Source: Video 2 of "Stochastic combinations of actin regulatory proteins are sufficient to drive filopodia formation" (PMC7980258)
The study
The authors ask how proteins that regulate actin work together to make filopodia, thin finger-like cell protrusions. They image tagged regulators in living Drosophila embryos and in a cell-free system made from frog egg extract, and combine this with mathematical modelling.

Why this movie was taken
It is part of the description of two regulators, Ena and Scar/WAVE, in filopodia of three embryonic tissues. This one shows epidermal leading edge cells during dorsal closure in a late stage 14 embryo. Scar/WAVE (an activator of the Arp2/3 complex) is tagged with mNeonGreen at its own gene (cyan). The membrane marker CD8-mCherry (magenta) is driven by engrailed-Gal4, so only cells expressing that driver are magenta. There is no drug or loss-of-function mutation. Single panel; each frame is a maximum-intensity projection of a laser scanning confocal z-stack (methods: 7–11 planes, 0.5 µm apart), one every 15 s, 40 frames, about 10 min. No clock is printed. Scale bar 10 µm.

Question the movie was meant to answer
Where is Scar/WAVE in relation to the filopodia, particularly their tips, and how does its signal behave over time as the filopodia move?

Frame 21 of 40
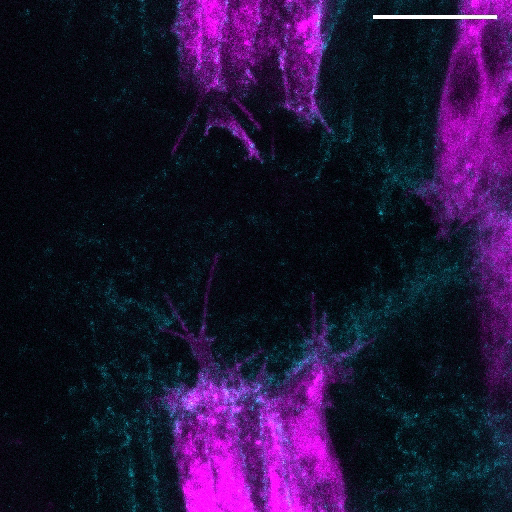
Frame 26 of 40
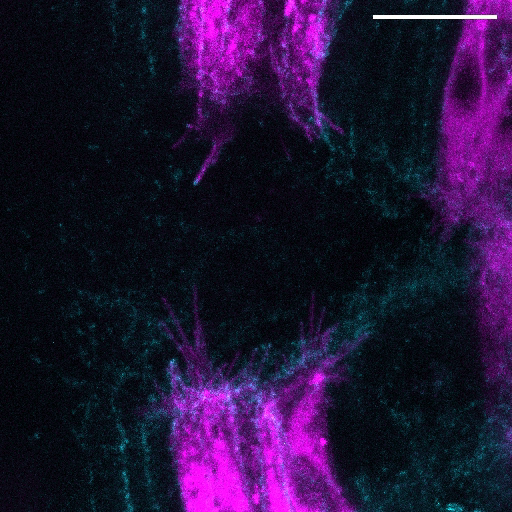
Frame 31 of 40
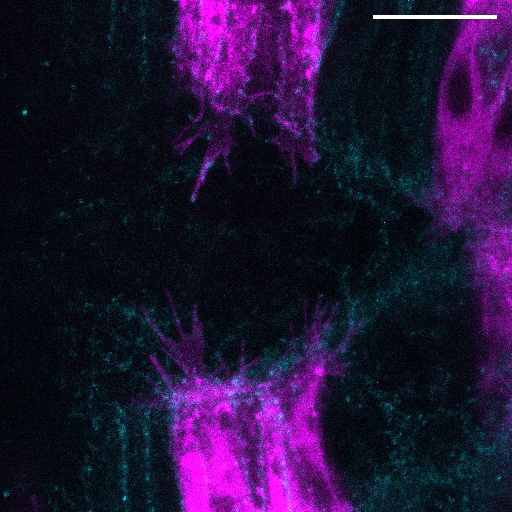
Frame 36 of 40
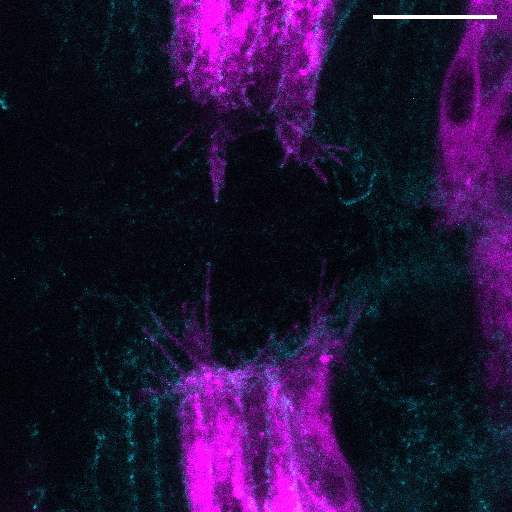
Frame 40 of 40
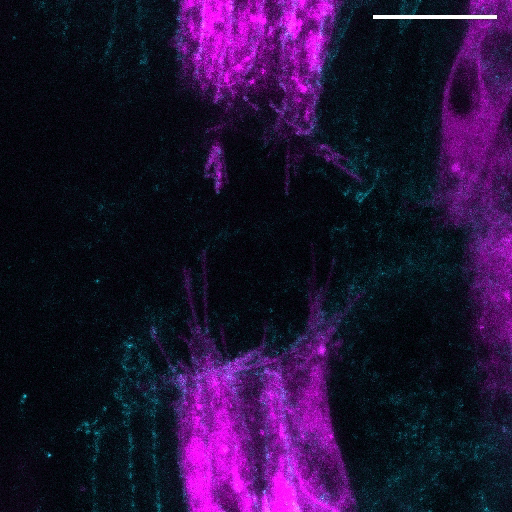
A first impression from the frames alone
Scar forms a continuous curved line in a CD8-mCherry-negative edge, which folds as a filopodial bundle approaches. Seen: a cup-shaped Scar line without CD8-mCherry becomes visible by about frames 34-35, is among the clearest Scar structures despite dimmer signal, and becomes a tight V as the bundle extends toward it (frames 36-40). Unlike punctate tip Scar, it resembles a lamellipodial edge. Inference: a CD8-mCherry-negative epidermal neighbour may use lamellar protrusion and respond to the approaching filopodia. An independently moving amnioserosa border is an alternative.

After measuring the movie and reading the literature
Scar-lined edge narrows near a neighbour's filopodium
In one event in one fly embryo, an actin-activating protein lined the curved edge of a cell lacking the membrane label, and that edge narrowed to a V within 15 seconds when a neighbour's finger-like protrusion was about one micrometre away, but whether the protrusion caused this is untested.

What cannot be said comes first. This is one arc and one fold in one embryo. To show that a filopodium causes such a fold one must count folds with and without filopodia; I tried, and the automatic count missed the known fold, so it is void. No other movie combines Scar with dorsal closure. There is no membrane marker on the cell and no depth information.

Scar/WAVE turns on Arp2/3, which builds the branched actin of sheet-like lamellipodia. The source paper follows it as spots at filopodium tips. Here a continuous Scar line is real: absent in frame 33, spots in frame 34, a smooth cup in frames 35-36, then a V. It is 3.4-6.2 µm long and two to four times brighter than its flanks. Matched traces at random places were as bright in under 0.5% of cases after bleaching correction, or 0.6-2.7% without it. Red is slightly raised on the line, but no more than green-to-red coupling elsewhere predicts, so there is no evidence of CD8-mCherry in it.

The fold is real and abrupt. The opening angle was 118 and 112 degrees, then 56, then 55-71. The limb facing the filopodium moved about 1.6 µm in 15 s, while tissue drift was below 0.1 µm. The visible tip was 0.8-1.1 µm away. It overlapped the V from frame 38 with no further narrowing. The timing and side fit a response; completion before visible contact argues against a simple push. Neither is decisive.

The likeliest owner is the unlabelled epidermal leading-edge neighbour. The line bounds Scar-positive material continuous with that epidermis, whose front had advanced over the preceding minutes and shown a weaker cup by eye at frames 23-28. An adjacent lobe also changes shape, but labelled signal lies within 1 µm of its front in some frames, so it is not a clean control. A hemocyte or amnioserosa edge remains possible; the Ena movie has an unlabelled sheet edge of uncertain identity.

The paper shows Scar only as spots at labelled filopodium tips in this tissue; neither Figure 1E nor the passages read mention an arc. The nearest paper opened, PMC5339884, already describes lamellipodia on these cells, and WAVE at lamellipodial edges is known in fly macrophages. What is left as new is one clear example of a Scar-lined edge and one coincidence. I give a filopodium-triggered fold about 12%. The raw stacks of the paper's 13 such videos could supply the missing count.

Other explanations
1. Filopodium causes the fold: about 12-15%. For: timing; the limb facing the tip moves, in the tip's direction (1 of 1). Against: narrowing precedes projected overlap and does not increase after it. There is no valid control rate. The adjacent lobe (x 375-405) changes shape in frames 24-28, but it is not a clean control: labelled signal lies 0.4-1.0 µm from its measured front in frames 24-26.
2. Hemocyte lamellipodium in the projection: about 10%. For: hemocytes use SCAR for lamellipodia; V1 has an unlabelled Ena sheet that could be one. Against: the lobe appears attached to the epidermal front; no cell body is seen.
3. Amnioserosa border: about 10%. For: faint Scar borders exist in the opening. Against: those are punctate, whereas this forms in 15-30 s, is bright and has free limbs.
4. Noise, drift or bleed-through: under 3%.
5. Tilt or movement through the 3-5 µm stack could change the projected shape. Not testable; may combine with any of the above.

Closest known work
Nearest: PMC5339884 (opened, passages): dorsal-most epidermal cells extend lamellipodia and filopodia during dorsal closure. Same protrusion class and tissue; no Scar imaging found.
PMC3992947 (opened, passages): leading-edge structures with lamellipodial and filopodial character, balanced by Ena and Dia. Different regulators.
PMC11519390 (opened, passages): WAVE at lamellipodial edges of fly macrophages and WRC-dependent epidermal wound lamellipodia. Same Scar-on-rim behaviour, other cells and stage.
PMC9102720 (opened, passages): zippering by lamellipodia and filopodia-like protrusions; no Scar arc in passages.
PMC7665897 (opened, passages): Steppke in leading-edge protrusions; no Scar localisation in passages.
PMC4194352 (opened, passages): SCAR in hemocyte lamellipodia; supports a rival.
PMC7862658 (opened, passages): contact-regulated filopodia in myotubes; different tissue.
Left as new: one example of endogenous Scar as a continuous line on a probable unlabelled leading-edge cell, and one coincidence of its narrowing with a filopodium. No paper showing such a fold was found in the searches.

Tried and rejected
Automatic lobe-width count with and without nearby red: rejected, because it did not lock onto the arc and missed the known 36-to-37 fold (0 of 1 positive control). Its 4 of 23 narrowing steps per window are mostly jumps between structures and are not used.
Adjacent lobe as a filopodium-free control: withdrawn, because labelled signal is close to it.
Connected-ridge detection broke the arc into pieces and used a wrong scale.
Front threshold positions are noisy, jumping up to 30-40 px between frames.
Drift rejected as the cause of the fold.
V4 and V6 were viewed only as whole sampled frames in other tissues; V8 labels fascin.

